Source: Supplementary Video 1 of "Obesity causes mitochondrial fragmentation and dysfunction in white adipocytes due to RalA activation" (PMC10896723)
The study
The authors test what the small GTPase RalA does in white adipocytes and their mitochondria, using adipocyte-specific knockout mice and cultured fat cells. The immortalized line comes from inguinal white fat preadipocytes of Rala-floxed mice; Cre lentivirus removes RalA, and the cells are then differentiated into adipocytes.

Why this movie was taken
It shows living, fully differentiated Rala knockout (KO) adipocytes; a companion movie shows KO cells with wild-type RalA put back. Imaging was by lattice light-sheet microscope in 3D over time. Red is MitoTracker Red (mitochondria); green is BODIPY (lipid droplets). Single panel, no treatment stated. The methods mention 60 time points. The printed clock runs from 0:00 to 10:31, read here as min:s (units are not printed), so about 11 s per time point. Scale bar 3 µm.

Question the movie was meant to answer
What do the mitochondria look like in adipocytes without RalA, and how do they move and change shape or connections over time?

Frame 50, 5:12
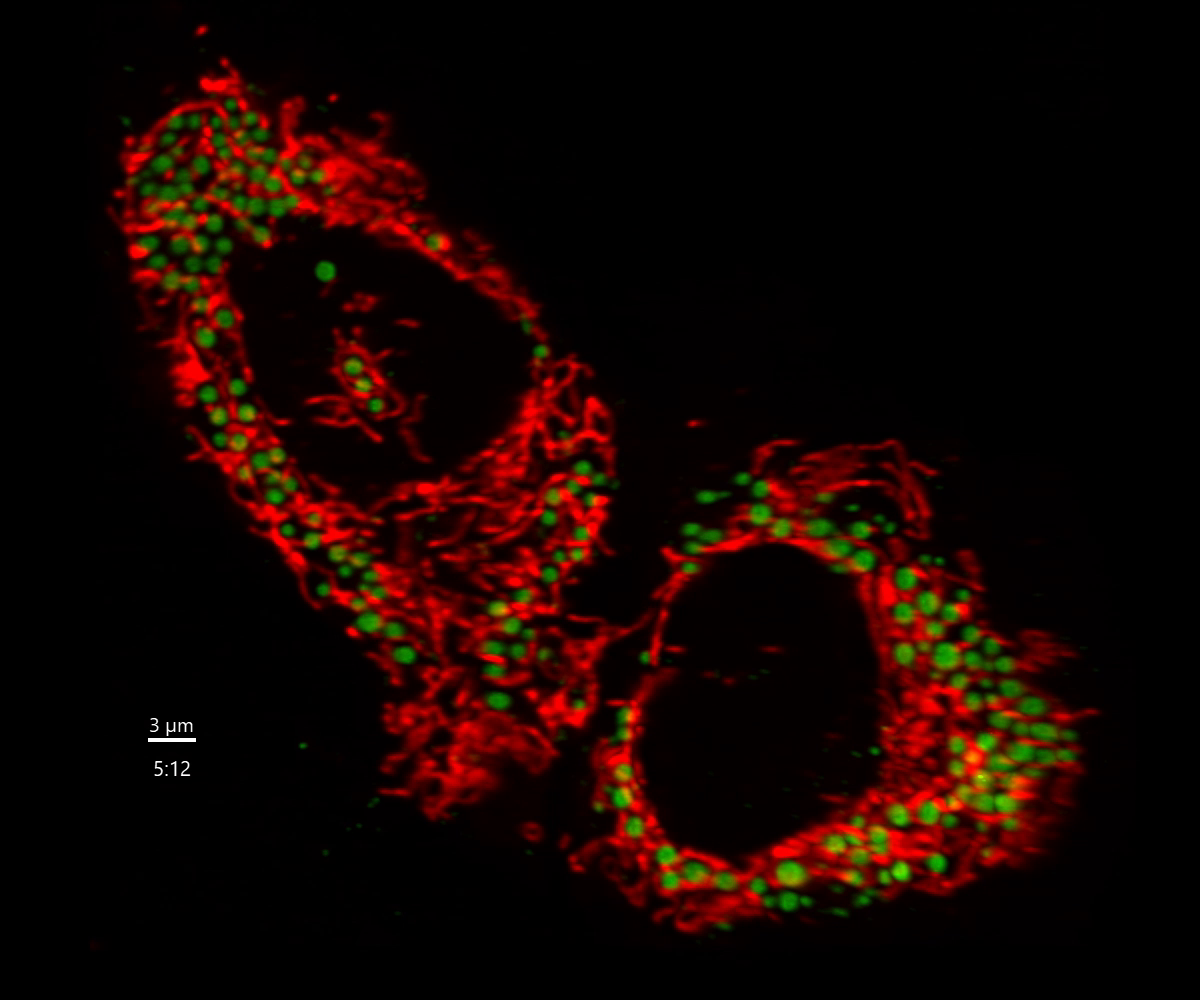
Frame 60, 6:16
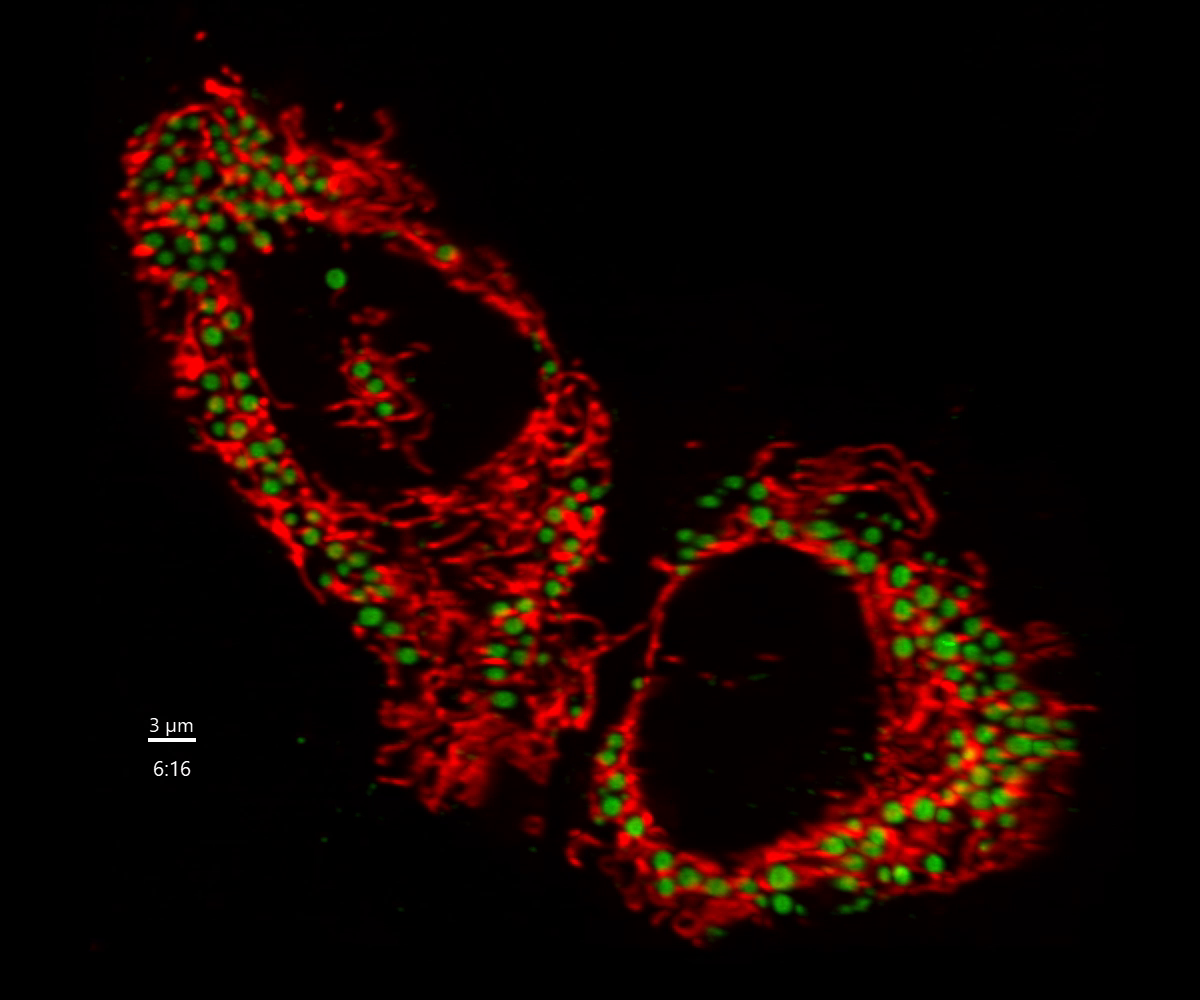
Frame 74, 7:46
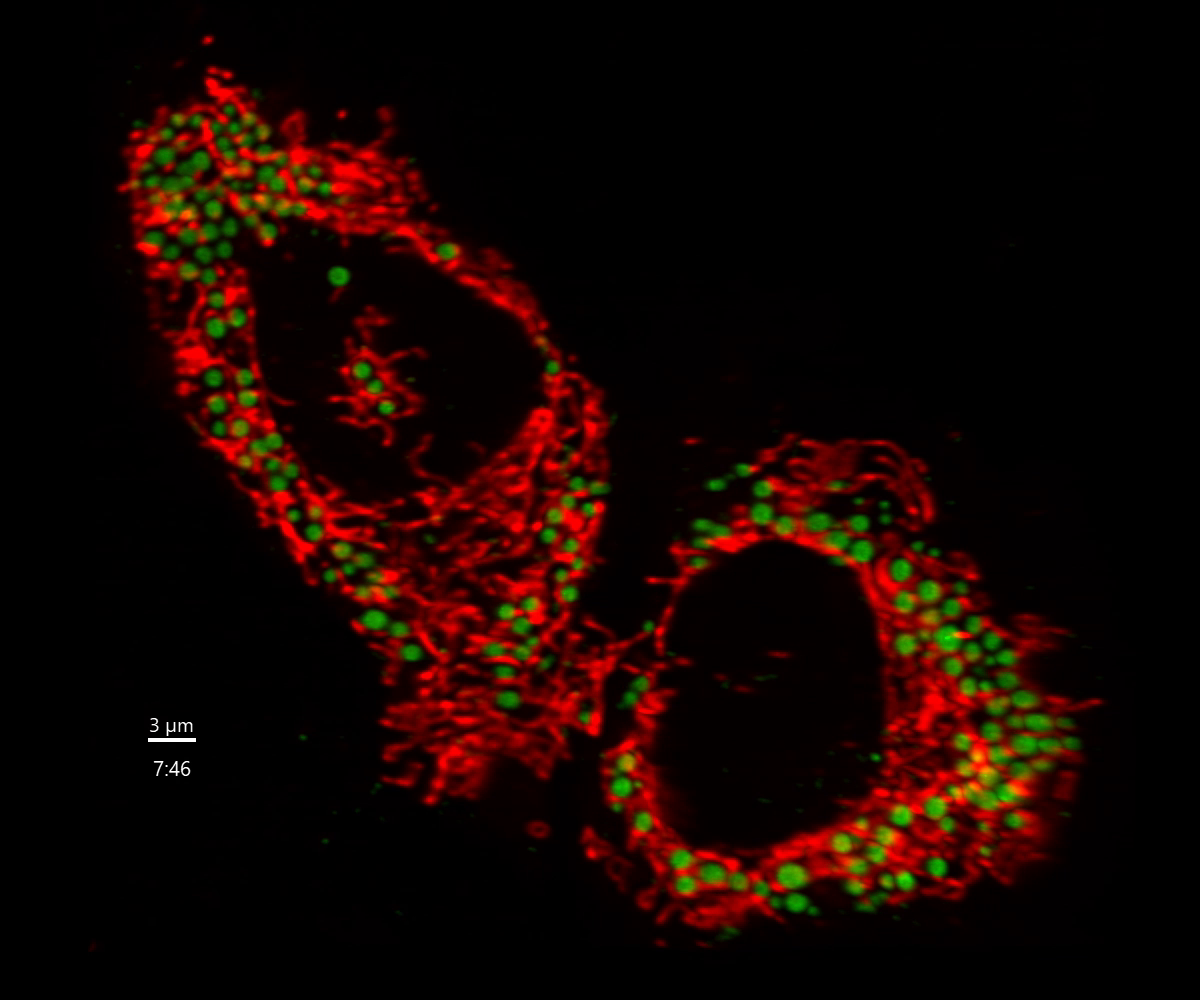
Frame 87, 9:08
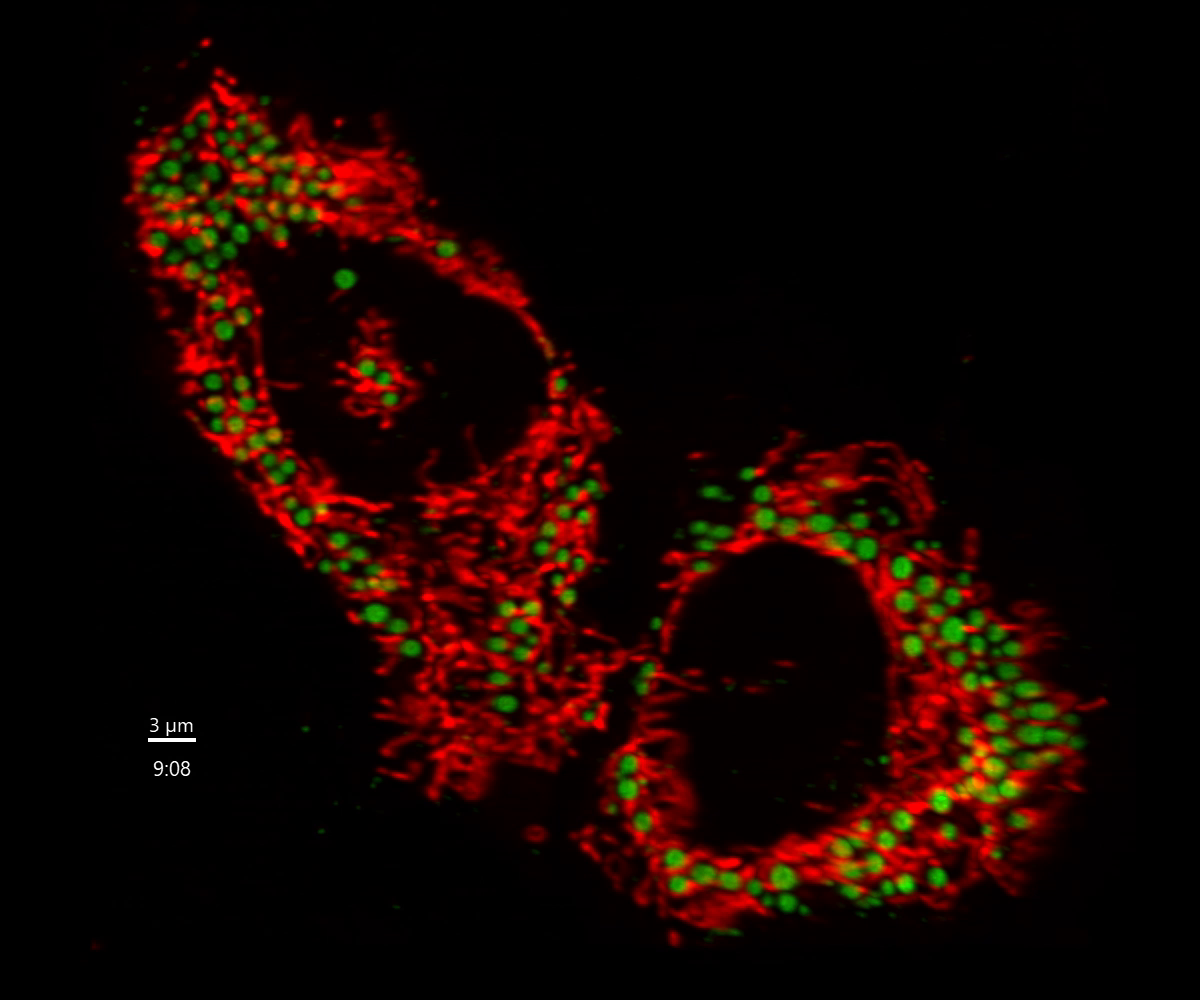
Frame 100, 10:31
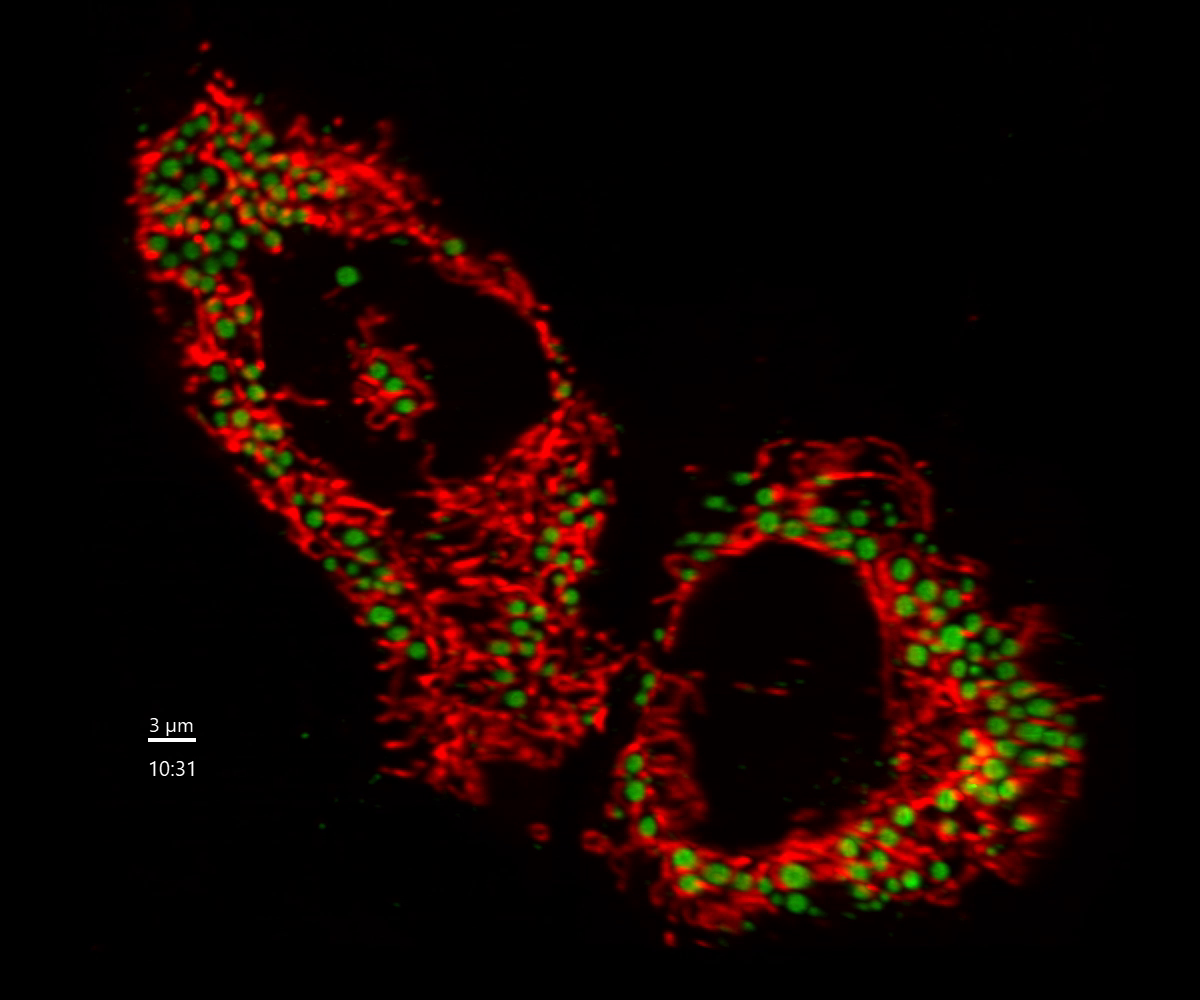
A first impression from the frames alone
Mitochondria spread over one side of the nucleus as a comb of separate, roughly parallel tubules. Seen: from about 7:00 short spikes appear on the rim's inner edge and lengthen into separate tubules pointing inward, reaching over 4 µm by 10:31, while the other sides of the nucleus barely change. The one-sidedness argues against a depth shift of the whole cell. Inference: separate teeth pointing the same way suggest tubules sliding along a set of cytoskeletal tracks above or below the nucleus, or into a local nuclear fold. Local tilt of a sheet of existing tubules is the main alternative. Known: mitochondria move along microtubules, and nuclei can be indented. Nothing in the background predicts a one-sided spread starting late in an untreated cell.

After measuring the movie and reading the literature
Sliding cell edge probably exposes stacked mitochondria
In one fat cell lacking RalA, a comb of mitochondria appears within about two minutes over one side of the nucleus while fat droplets in the same thin edge slide by about 5 µm, so the whole edge probably moved and leaned over, although without depth data this cannot be proved.

The test that would settle this, a side view of the 3D stack, cannot be run on a flattened movie. What follows concerns one event in one cell.

A living RalA-knockout fat cell has a thin strip of cytoplasm along one side of its nucleus. The first reader saw mitochondria spread from it over the nucleus as a comb. The comb is there. Among 60 true time points, the inner edge creeps at 0.16 µm/min, runs at 1.2 µm/min from about 6:47 to 8:34, then slows to 0.28. Teeth rise from 0-1 to 7-8. It is one-sided: 3 of 12 sectors around the nucleus advance 1.56-2.09 µm in 1.8 min, while seven stay at or below 0.75. Drift, bleaching and splicing do not explain it.

The proposed cause, tubules sliding along tracks or into a fold, is not supported, though neither is excluded. Lipid droplets in the strip slide about 4.9 µm as the comb starts, keeping order, spacing and size. Teeth begin at their base within about a minute and stay at fixed positions along the strip. Haze runs ahead of sharp tubules. Together this suggests that the strip moved as a body and that a standing wall of mitochondria leaned over the nucleus. The lean is inferred; I give it 60%.

Several measurements pull the other way. The same strip slid at about 1:25-1:47 and slid back, with only a small passing bulge, so sliding alone is not enough. Red rises 1.32-fold in a box on the strip but 1.16-fold in a larger box and 1.01-fold over the whole cell, so plain redistribution is possible. Comparable haze exists at edges without a comb. Spots over the nucleus glide 4.8 µm the same way all movie, without a clear step at the event. The outer edge retracts about 2.3 µm over the movie, but noise hides any step. Tooth tips further in start up to 2.7 min apart.

No comb was found in the other KO cell, where at least two sectors could not be read, or in the rescued movie, where two flagged sectors were threshold flips. One event cannot be linked to RalA.

The paper uses these movies for fission and fusion counts; the text and figures examined do not mention the event. The nearest paper opened, MitoTNT, already describes varied mitochondrial motion and takes cell movement as minimal in 5-min movies. What remains new is one instance. A practical caution, inferred: bulk motion of this size could be counted as mitochondrial motility by network tracking.

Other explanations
1. Tubules sliding along parallel tracks (12%). For: separate, roughly parallel teeth; uneven onset of tips further in (x=672); whole-cell red unchanged. Against: near-simultaneous onset at the base, and lipid droplets move in the same interval. No microtubule label: untested.
2. Local nuclear fold or indentation (12%). For: inward and one-sided. Against: nothing direct; no nuclear dye, so untested. It could coexist with the best explanation.
3. Neighbouring cell's process climbing over (6%). For: its tip touches the rim at y 640-700 and a tubule crosses there late. Against: haze starts low on the rim, near y 800, away from the contact.
4. Stage drift or whole-cell depth shift (3%). Against: total frame drift about 2.4-2.6 px; 7 of 12 sectors of the same cell move little.
5. Wall leaning into the scanned depth from outside it: not separable from the best explanation, included there. Other 7%.

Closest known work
Nearest: PMC10184899 (MitoTNT, passages opened): lattice light-sheet mitochondria with translation, rotation, twisting and concentric inward motion; cell movement taken as minimal in 5-min movies. Same kind of imaging and tracking; in the passages opened, no one-sided comb over a nucleus and no joint slide of droplets. What is left as new is only this single instance.
PMC10881163 (passages opened): fibroblast tail retraction is abrupt and often passive through release of adhesions. Similar kind of edge motion; different cells, no mitochondria in passages returned.
PMC9120458 (passages opened): dorsal actin cables coupled to the nucleus move it with retrograde flow. Possible cause of the glide of spots over the nucleus; not tested here.
PMC10008531 (opened, search returned little; abstract): mitochondrial distribution and local orientation rely mostly on microtubules.
PMC11018602 (abstract only): lipid droplets compress the adipocyte nucleus.

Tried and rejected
Splices, bleaching, brightness (ruled out). Drift (too small). Gap-limited front tracing jumped between rows; replaced by the outermost-pixel measure. Red rise as proof of unmasking: dropped after larger boxes. Haze as a specific sign of depth: downgraded after sector controls. Slide as unique to the comb: rejected, earlier slides found. Laplacian sharpness: dips 0.049 to 0.035 at 8:01, returns to 0.047; weak, rim texture is in the box. First sector test of the upper cell failed because of the patch over its nucleus; rerun from a larger radius. Literature searches on nuclear rotation, invagination, organelles moving with the nucleus and edge retraction found nothing closer. Checks ended in script errors; no numbers from 16 used.

